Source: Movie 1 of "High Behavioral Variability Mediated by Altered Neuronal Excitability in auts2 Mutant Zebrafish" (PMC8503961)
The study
The authors made a zebrafish line with a TALEN-induced mutation in auts2a, the main homolog of the human autism susceptibility gene AUTS2, and tested escape behavior and the activity of the Mauthner neurons, which drive fast escapes.

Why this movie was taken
It belongs to the behavioral tests. A 6-8 days postfertilization larva is held in agarose with the tail freed, and a 10-ms water pulse from a glass capillary is directed at it. The text cites this movie with the tests in which the jet is aimed at the otic vesicle; the caption does not state the stimulus site. Methylene blue was used to make the jet visible. Bright-field, grayscale, no fluorescent marker. Three panels side by side show three trials of one auts2a mutant larva, head up; there is no wild-type panel. Filmed at 1000 frames per second; the printed clock runs from -3 to 116 ms. Zero is probably jet contact, but this is not stated. No scale bar is visible.

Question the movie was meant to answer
What, if anything, does the tail do after the water jet in each trial, and when?

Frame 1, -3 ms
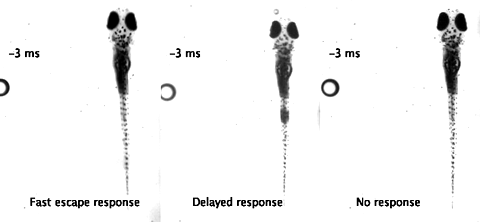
The system is the escape circuit of a larval zebrafish, read out by its tail. The head is held in agarose, so the animal cannot turn away, but the trunk muscle behind it can still bend the freed tail. In wild-type larvae, hair cells of the ear excite the eighth nerve, which drives the Mauthner cell, one of a pair of giant hindbrain neurons. Its axon crosses the midline and runs down the spinal cord, where a single spike excites motor neurons along the opposite side and inhibits the stimulated side. The result is a C-bend within roughly 10 ms. Other reticulospinal neurons can produce later, more variable bends when Mauthner stays silent. A water jet may also excite lateral line and skin afferents, so the response need not come from the ear alone.

The experiment asks how reliably one auts2a mutant turns this stimulus into movement; the authors label the trials fast, delayed and no response.

At -3 ms the circuit shows no motor output: in all three trials the tail lies straight in line with the body, its rows of melanophores unbent, and no jet is evident near the head. The different outcomes therefore begin from similar postures, though posture cannot reveal the excitability of the neurons.

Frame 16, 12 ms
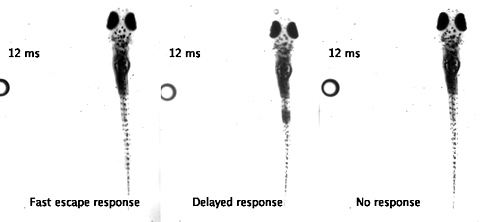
The escape circuit has still produced no bend in any trial at 12 ms, even in the one labelled fast, but the jet has already moved the whole larva. In all three trials the body starts to shift between -1 and 0 ms, too soon for a neural response. The trunk swings slightly toward one side, the middle of the tail follows by about 8-10 ms, and the far tail is still moving that way at 12 ms. The shift is only about 1% of body length and nearly the same in shape each time, so water is probably pushing a passive body.

In the delayed trial a faint cloud, probably dyed water, lies beside the ear at -1 and 0 ms and is gone by 2 ms. The tails drift toward that side, while in the fast and no-response trials the ear region is pushed the other way, as if the body pivots in its agarose. Zero is therefore close to jet contact, and the jet reached the larva in every trial. The push was not identical: the ear region moved about twice as far in the fast trial as in the no-response trial, and hardly at all in the delayed trial at first.

Hair cells, eighth nerve and hindbrain have thus had about 12 ms without visible movement, slightly beyond the roughly 10 ms given for wild type. That does not exclude Mauthner firing, because force may build through the 10-ms pulse before threshold and muscle needs a few more milliseconds to bend the tail.

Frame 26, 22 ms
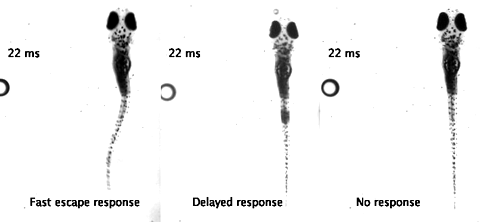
The escape circuit has now produced motor output in the fast trial only. The tail base and mid-tail leave the passive drift at about 16-17 ms, the far tail follows at about 18 ms and the end a millisecond later. By 22 ms the whole tail has swung to one side. Trunk muscle on the inside of the bend is probably shortening along many segments almost at once, with the opposite side held relaxed by crossed inhibition. The tip lags until about 21 ms, as expected if water drag holds back a thin, passively carried end, so the S-like shape need not mean a second contraction. The rear of the trunk first leans slightly with the bend, then from about 19 ms bows the other way, probably recoiling from the accelerating tail.

The bend goes against the earlier drift, toward the side away from the dyed water seen in the delayed trial. If the jet came from the same side here, as the similar push suggests, this is the side a crossed reticulospinal command would contract.

Acoustic startles in wild-type larvae start at about 10 ms when short-latency, with about 16 ms dividing them from long-latency ones (PMC8570833). An onset of 16-17 ms after the jet lies at that border. A jet builds force more gradually than a sound pulse, so this neither proves nor excludes Mauthner firing.

The delayed and no-response trials show no bend. The near half of each tail eases back while the end stays displaced, as in passive recovery.

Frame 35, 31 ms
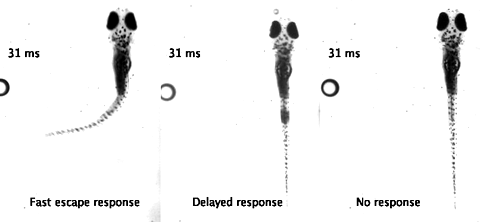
The motor command in the fast trial is now becoming one strong C-bend. From 22 to 31 ms the tail sweeps to the same side with rising speed, until its end lies nearly at right angles to the body. Curvature is strongest just behind the trunk, where thick muscle is probably contracting on the inside of the bend. The S-shape straightens out by 25-27 ms as the tip catches up, and no counter-bend appears, which supports passive lag of the tip rather than a second contraction. The opposite bow of the rear trunk is greatest at about 25-26 ms and reverses by 31 ms, so it was probably recoil against the accelerating tail.

The delayed and no-response trials still show no bend. Because this same larva can bend strongly, its spinal cord and muscle are capable of responding. The jet also nudged the body in all three trials, so it did not simply miss. The command probably failed to arise further upstream, in the ear, its synapses or the hindbrain. Habituation could also explain this, as could a smaller force at the ear, whose region moved most in the fast trial.

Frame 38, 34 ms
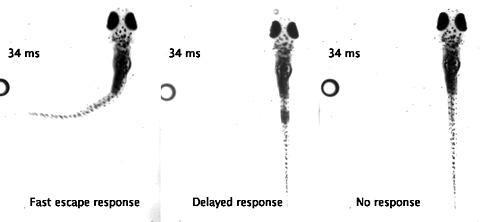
The fast trial's C-bend is still deepening, about 17 ms after it began, so trunk muscle on the inner side is probably still pulling or carried on by momentum. Between 31 and 34 ms the tail sweeps on, only slightly slower than its peak speed near 30 ms. Its end passes a right angle to the body at about 33 ms and then points slightly headward. The rear trunk now leans into the bend, and curvature also grows in the far half of the tail. Force has probably reached both ends of the freed body, though water drag and inertia also shape the thin tip.

A Mauthner spike lasts only about a millisecond, so muscle twitch duration, and probably firing by other reticulospinal neurons, would have to sustain the bend. No counter-bend appears, so the opposite side has not yet taken over visibly.

The delayed and no-response tails remain straight, so no motor command is visible in either trial.

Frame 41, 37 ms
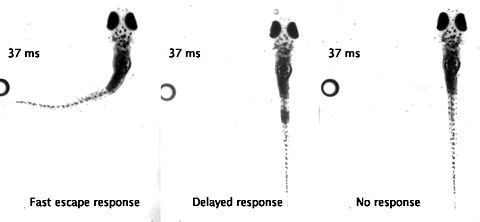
The escape bend in the fast trial is still moving toward the trunk, but the whole sweep is running out of speed. Between 34 and 37 ms the rear trunk leans further into the bend and carries the near half of the tail headward, each by a smaller step every millisecond. The tip slows more sharply, to about a third of its speed, and the tail end keeps almost the same angle to the body. The tail itself is therefore opening slightly while the trunk curves more.

Thick inner-side trunk muscle is probably still shortening, or momentum is carrying it on. The thin tail probably yields to water drag as its own twitch fades. Early contraction on the opposite side could also unbend the tail, but no reversal of the sweep is visible, so the frames cannot separate these. The slowing suggests that the C-bend is nearing its peak, about 20 ms after onset.

The delayed and no-response tails remain straight.

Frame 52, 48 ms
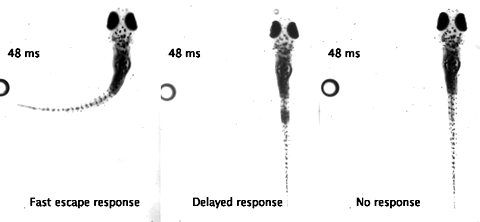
The escape bend in the fast trial has peaked and begun to unwind from the trunk end. The rear trunk reaches its furthest lean, about 40 degrees, at about 38-41 ms, roughly 22-24 ms after onset. In freely swimming wild-type larvae the first startle turn lasts only about 10 ms (PMC8570833), but a restrained body cannot be compared directly. The trunk then swings back toward the midline, drawing the near half of the tail with it, while the tip hardly moves. Curvature therefore leaves the trunk and spreads into the tail, turning the sharp bend into a smoother arc.

Inner-side trunk muscle is probably relaxing. Stretched skin, notochord and opposite muscle could then recoil, with water drag holding the tip back. Opposite-side motor neurons may also be starting a counter-bend; in swimming larvae, such contractions travel from head to tail. The return is much slower than the first sweep, which argues against a strong opposite contraction so far but does not exclude a weak one.

The delayed and no-response tails remain straight at 48 ms, some 30 ms after the fast trial's onset.

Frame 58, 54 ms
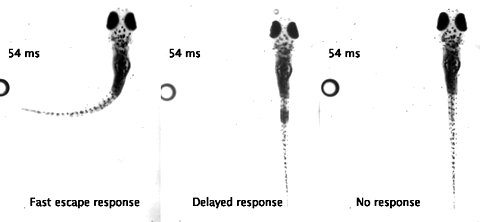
The delayed trial now probably shows its first motor output. From about 50 ms the near half of the tail, just behind the abdomen, edges toward the side of the fast trial's bend. The abdomen stays in place and the tip barely moves. The 10-ms pulse should be long over, so a fresh push from the jet is unlikely, and the lagging tip resembles the fast trial's onset. The tail had lain almost still for over 10 ms beforehand, so this is not the tail of the earlier passive drift. Inner-side muscle is probably starting to shorten, some 33 ms later than in the fast trial and more gently. Long-latency startles in wild-type larvae start at about 43 ms on average (PMC8570833) and are generally attributed to neurons other than Mauthner (PMC8272403), so such an onset is not abnormal in itself. Slow build-up of sensory drive in the hindbrain is another possibility. The shift is still small and needs to keep growing to confirm a bend.

In the fast trial, the trunk and tail go on unwinding slowly, and the tip has begun to return too. No counter-bend has formed, so elastic recoil against drag remains sufficient to explain it. The no-response tail remains straight.

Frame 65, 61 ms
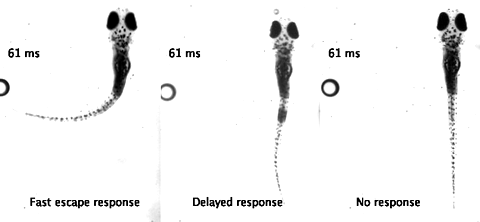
The delayed trial's motor command is now confirmed: the movement suspected at 54 ms keeps growing into a real bend. The base and middle of the tail swing out faster from about 56 ms. The tip stays behind until about 56-57 ms, then starts to follow, again as expected from water drag on a thin end. The bend starts behind the abdomen, which does not yet lean into it.

Inner-side muscle is probably shortening more gradually than in the fast trial, where the tail was swept aside within about 5 ms of onset. The abdomen's opposite bow is less than a tenth of the fast trial's, which suits a weaker acceleration with less recoil. Recruitment of reticulospinal neurons other than Mauthner could explain this, but a late Mauthner spike or a spontaneous swim unrelated to the jet remains possible. The bend is directed away from the dyed water seen beside this larva, as in an escape, though a spontaneous bend would go that way half the time.

The fast trial's tail unwinds slowly and steadily with no counter-bend, but its trunk has almost stopped returning. The no-response tail stays straight.

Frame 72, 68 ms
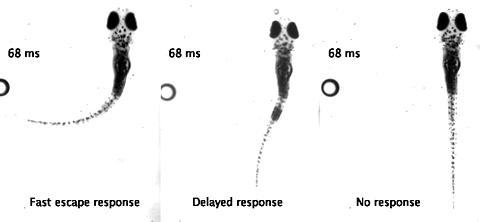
The delayed trial's motor command is still building. Inner-side muscle where the trunk meets the tail is probably continuing to shorten, because the tail base turns further with each millisecond and the tip's speed doubles between 61 and 68 ms. The abdomen only now starts to lean with the bend. About 18 ms after onset, the tail end still points nearly tailward, whereas at the same stage the fast trial's tail had passed a right angle. The slower bend suggests fewer motor neurons firing, or firing less synchronously, which suits reticulospinal drive without Mauthner but does not prove it.

The tail also keeps a gentle S-shape, which had straightened within about 10 ms in the fast trial. Water drag on a weakly driven tip could explain this, but so could a swim-like wave with some opposite-side activity in the far tail.

In the fast trial the tail still unwinds slowly without a counter-bend, but the trunk has stopped returning and holds about a third of its peak lean. Free recoil alone would probably bring it further back. Lingering inner-side tension, drag on the moving tail or the agarose could be holding it there. The no-response tail stays straight.

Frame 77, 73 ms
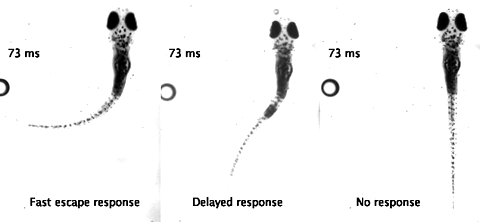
The delayed trial's motor command outlasts the fast trial's rise. About 23 ms after onset, when the fast bend was at its peak, the rear trunk is still leaning further and the tail tip sweeps on, nearly half as fast again as at 68 ms. Inner-side trunk muscle probably still gains on drag, through repeated or staggered motor neuron firing rather than one synchronous twitch. That suits prolonged reticulospinal drive, though a late Mauthner spike followed by other activity would fit too.

Bending is concentrated where the trunk meets the tail, which swings the tail round almost as a unit. The far tail keeps its gentle opposite curve, as a drag-loaded, weakly driven end would. No opposite bend travels along it, so the swim-like wave raised earlier gains no support.

The fast trial's tail continues its slow return while its trunk stays leaning. There is still no counter-bend, although in freely swimming larvae one follows the C-bend (PMC11527297). Without a restrained wild-type comparison, this cannot be assigned to the mutation. The no-response tail remains straight.

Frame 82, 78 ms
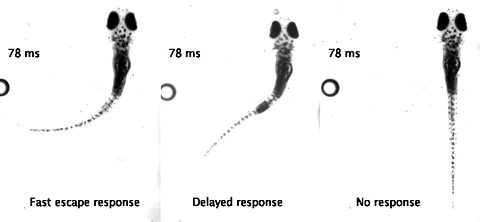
The delayed trial's motor command is still moving the tail about 28 ms after onset. The rear trunk swings further toward the bend side, and the tail follows at a nearly constant tip speed, its end turning from about 20 to 45 degrees away from the body axis. Inner-side trunk muscle is probably still shortening, or holding tension while momentum carries the tail on. Steady rather than rising speed suggests that muscle force and water drag are now roughly balanced.

The far tail's opposite curve is flattening, and by 78 ms the tail lies almost in line with the rear trunk. This is what a passive, drag-held end does as it catches up, and it further weakens the idea of opposite-side contraction there. The bend remains concentrated in the trunk, without the tight C of the fast trial.

The fast trial's tail keeps easing back with no counter-bend, and the no-response tail remains straight.

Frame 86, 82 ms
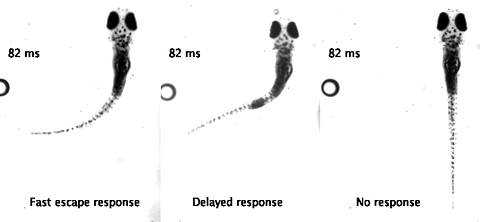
The delayed trial's motor command is still deepening the bend about 32 ms after onset. The tail turns as a nearly straight rod from about 45-50 to 62-69 degrees off the body axis, with the tip at constant speed and most of the curvature where the trunk meets the tail. Inner-side muscle there is probably still shortening against drag. The fast trial passed this angle within about 13 ms of onset, so the tails now differ more in rate than in extent: staggered firing could build a large bend over time, whether or not Mauthner took part. The abdomen, however, leans only about 25 degrees, against a peak of about 40 in the fast trial, so the muscle further forward has probably contributed less.

The far tail's opposite curve has almost gone, supporting passive lag again. The rear trunk and base of the tail may be starting to slow, but the change is too small to call a peak.

The fast trial's tail eases back a little further with no counter-bend, and the no-response tail stays straight.

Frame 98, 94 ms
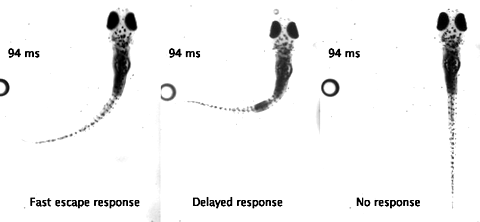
The delayed trial's trunk bend has now peaked and begun to unwind. The rear trunk and base of the tail are furthest over at about 84-87 ms, some 34-37 ms after onset against 22-24 ms in the fast trial, then swing back increasingly quickly. This supports the slowing suspected at 82 ms. The abdomen's peak lean, about 27 degrees, stays well below the fast trial's 40, although the base of the tail turns about as far. Most of the tail passes a right angle to the body at about 88 ms, the last stretch by about 92 ms, and its headward sweep has nearly stopped by 90 ms.

As the trunk opens, the near half of the tail curves toward the bend side, so curvature passes tailward, much as it did in the fast trial. Inner-side trunk muscle is probably relaxing while drag holds back the thin tail. The quickening return could also reflect opposite-side contraction, perhaps the start of a swim-like wave, but the trunk has not crossed the midline and elastic recoil could suffice.

The fast trial's tail keeps unwinding slowly without a counter-bend. The no-response tail remains straight, so even a response as late as the delayed one is absent there so far.

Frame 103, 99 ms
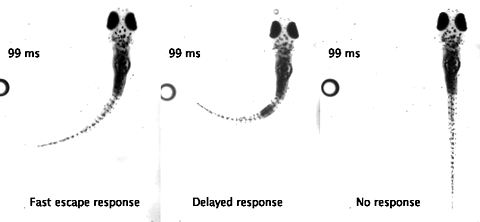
The delayed trial's bend is now passing from the trunk into the tail. From 94 to 99 ms the rear trunk and tail base swing back at a fairly steady rate, so the quickening noted at 94 ms has levelled off, which slightly weakens the case for a strong opposite contraction. The near half of the tail follows, while the tip is drawn toward the body mostly along its own length. A thin tail slips lengthwise through water more easily than sideways, so this suits an end towed by the recoiling trunk. As a result the tail end points more headward and the mid-tail bends into a rounded hook. Inner-side tail muscle may also still be contracting, after the trunk's has relaxed, as in a head-to-tail swimming wave. The trunk has not crossed the midline, so no counter-bend has formed.

The fast trial's tail still eases back slowly, and the no-response tail remains straight.

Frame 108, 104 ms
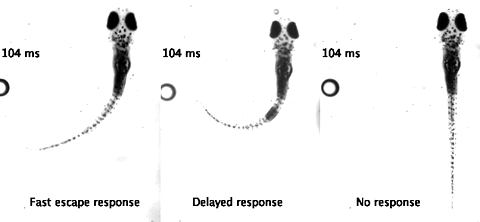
The delayed trial's trunk is still unbending while its tail curls further, so the bend keeps travelling tailward. The rear trunk and tail base swing back at a steady or slightly slowing rate, with no new burst that would mark strong opposite-side contraction. The middle of the tail is carried away from the head, but the tip mostly slides toward the body. As a result the far tail points more steeply headward and the hook deepens.

Drag on a towed, passive end could produce this. However, the fast trial's tail opened into a smoother arc as its trunk recoiled, so the hook makes lingering inner-side contraction in the tail somewhat more plausible. That would suit a head-to-tail swimming wave, but a faster trunk return could also explain it. The trunk has still not crossed the midline.

The fast trial's tail eases back slightly, and the no-response tail remains straight, without even a late motor command.

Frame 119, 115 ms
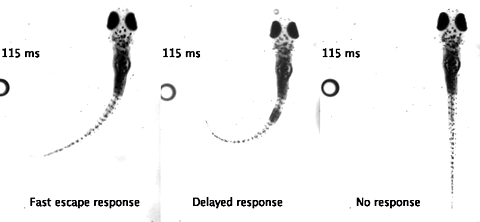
The delayed trial's bend has moved further into the tail while its trunk slowly recovers, about 65 ms after onset. The rear trunk and tail base edge back at a gently slowing rate. The tip first slides toward the body, then mostly tailward as the very end comes to point almost headward. It still follows roughly its own length, as expected of a towed tail. Yet the hook keeps its total bend and only shifts tailward as the return slows, so lingering inner-side muscle tension also remains plausible. The trunk has not crossed the midline, and neither trial has shown a counter-bend.

The fast trial's tail eases back a little, but its trunk has barely returned since about 60 ms. That hold fits weak lingering tension, drag or the agarose better than free recoil. The no-response tail stays straight.

One mutant larva thus bent at about 16-17 ms, at about 50 ms, or not at all by 115 ms. Its motor output works and the jet pushed it in every trial, so the variability probably arises upstream, in sensory drive or hindbrain recruitment. Habituation, or unequal force at the ear, could produce the same three outcomes. Without Mauthner recordings or wild-type trials, the movie cannot show which, or assign it to auts2a.

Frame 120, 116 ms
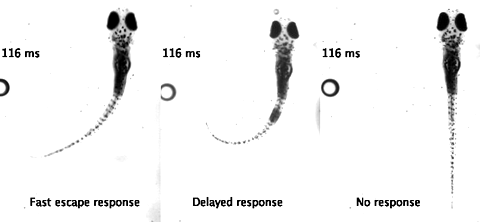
The motor system does nothing new in this last millisecond. In the delayed trial, the tail end slips very slightly further tailward with its hook intact, continuing the slow recovery of the trunk. The fast trial's tail barely moves and the no-response tail stays straight.

The recording therefore ends with both bent tails still on the bend side of the midline. A counter-bend is absent only within this window, about 100 ms after onset in the fast trial and 66 ms in the delayed one. Likewise, "no response" means no motor command by 116 ms, and a later one cannot be excluded.

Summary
A zebrafish larva escapes when ear hair cells excite the eighth nerve, which drives hindbrain reticulospinal neurons. The Mauthner cell is the fastest of these, and its crossed axon recruits motor neurons along one side of the trunk. Here only the freed tail reveals that output, in three trials of one auts2a mutant.

The jet nudged the body passively from about 0 ms in all three trials. In the fast trial the tail then began to bend at about 16-17 ms. It passed a right angle to the body near 33 ms, and the trunk peaked at 38-41 ms. The trunk recovered quickly until about 60 ms and then kept about a third of its lean while the tail unwound slowly. In the delayed trial the tail began to bend at about 50 ms and built up gradually. It passed a right angle near 88 ms, and the trunk peaked at 84-87 ms. The bend then moved tailward, leaving a hooked tail at 116 ms. In the third trial the tail never bent. Neither response showed a counter-bend. Muscle works in this larva, so recruitment probably varied upstream, although unequal force at the ear or habituation remains possible.

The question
The movie answers what the tail did clearly, and when to within a millisecond or two of the first push. The fast-trial tail bent strongly from about 16-17 ms: it is straight at -3 ms, past a right angle at 34 ms and still partly bent at 116 ms. The delayed-trial tail bent to the same side from about 50 ms: it is straight at 34 ms, bending at 68 ms and past a right angle at 94 ms. The no-response tail made only the slight early drift shared by all three trials, then crept back, and formed no bend by 116 ms.

Because the body starts to shift between -1 and 0 ms in every trial, zero is close to jet contact and the jet did not miss in the no-response trial. Acoustic startles divide at about 16 ms into short- and long-latency forms (PMC8570833), so the fast trial lies at the border and the delayed one among the long-latency forms. That scale was set with sound in free larvae and may not transfer to a jet. The movie cannot show whether Mauthner fired or whether the mutation caused these differences.

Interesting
1. The delayed bend was slower as well as later, taking about 38 ms from onset to reach a right angle against about 16 ms. The base of the tail turned about as far, but the abdomen leaned only about 27 degrees against 40. Staggered reticulospinal recruitment without Mauthner could explain this. The rate difference is clear, the cause uncertain. Record or ablate Mauthner while filming many calibrated trials.

2. Neither bent tail crossed the midline, roughly 100 and 66 ms after onset, and the fast trial's trunk stopped returning at about 60 ms. Opposite-side drive could be weak, inner-side tension could linger, or restraint could suppress the return. The absence is certain within this window, but its meaning is not. Record both sides' motor nerves in identically mounted mutants and wild-type siblings.

3. Only in the delayed trial does the body carry a dark block, just behind the abdomen, which moves with it. It may be gut content, implying a different feeding state or time between trials, or attached material that stiffens the body near where the bend starts. I am unsure which. Check trial order and larval identity, then repeat after fasting and cleaning.

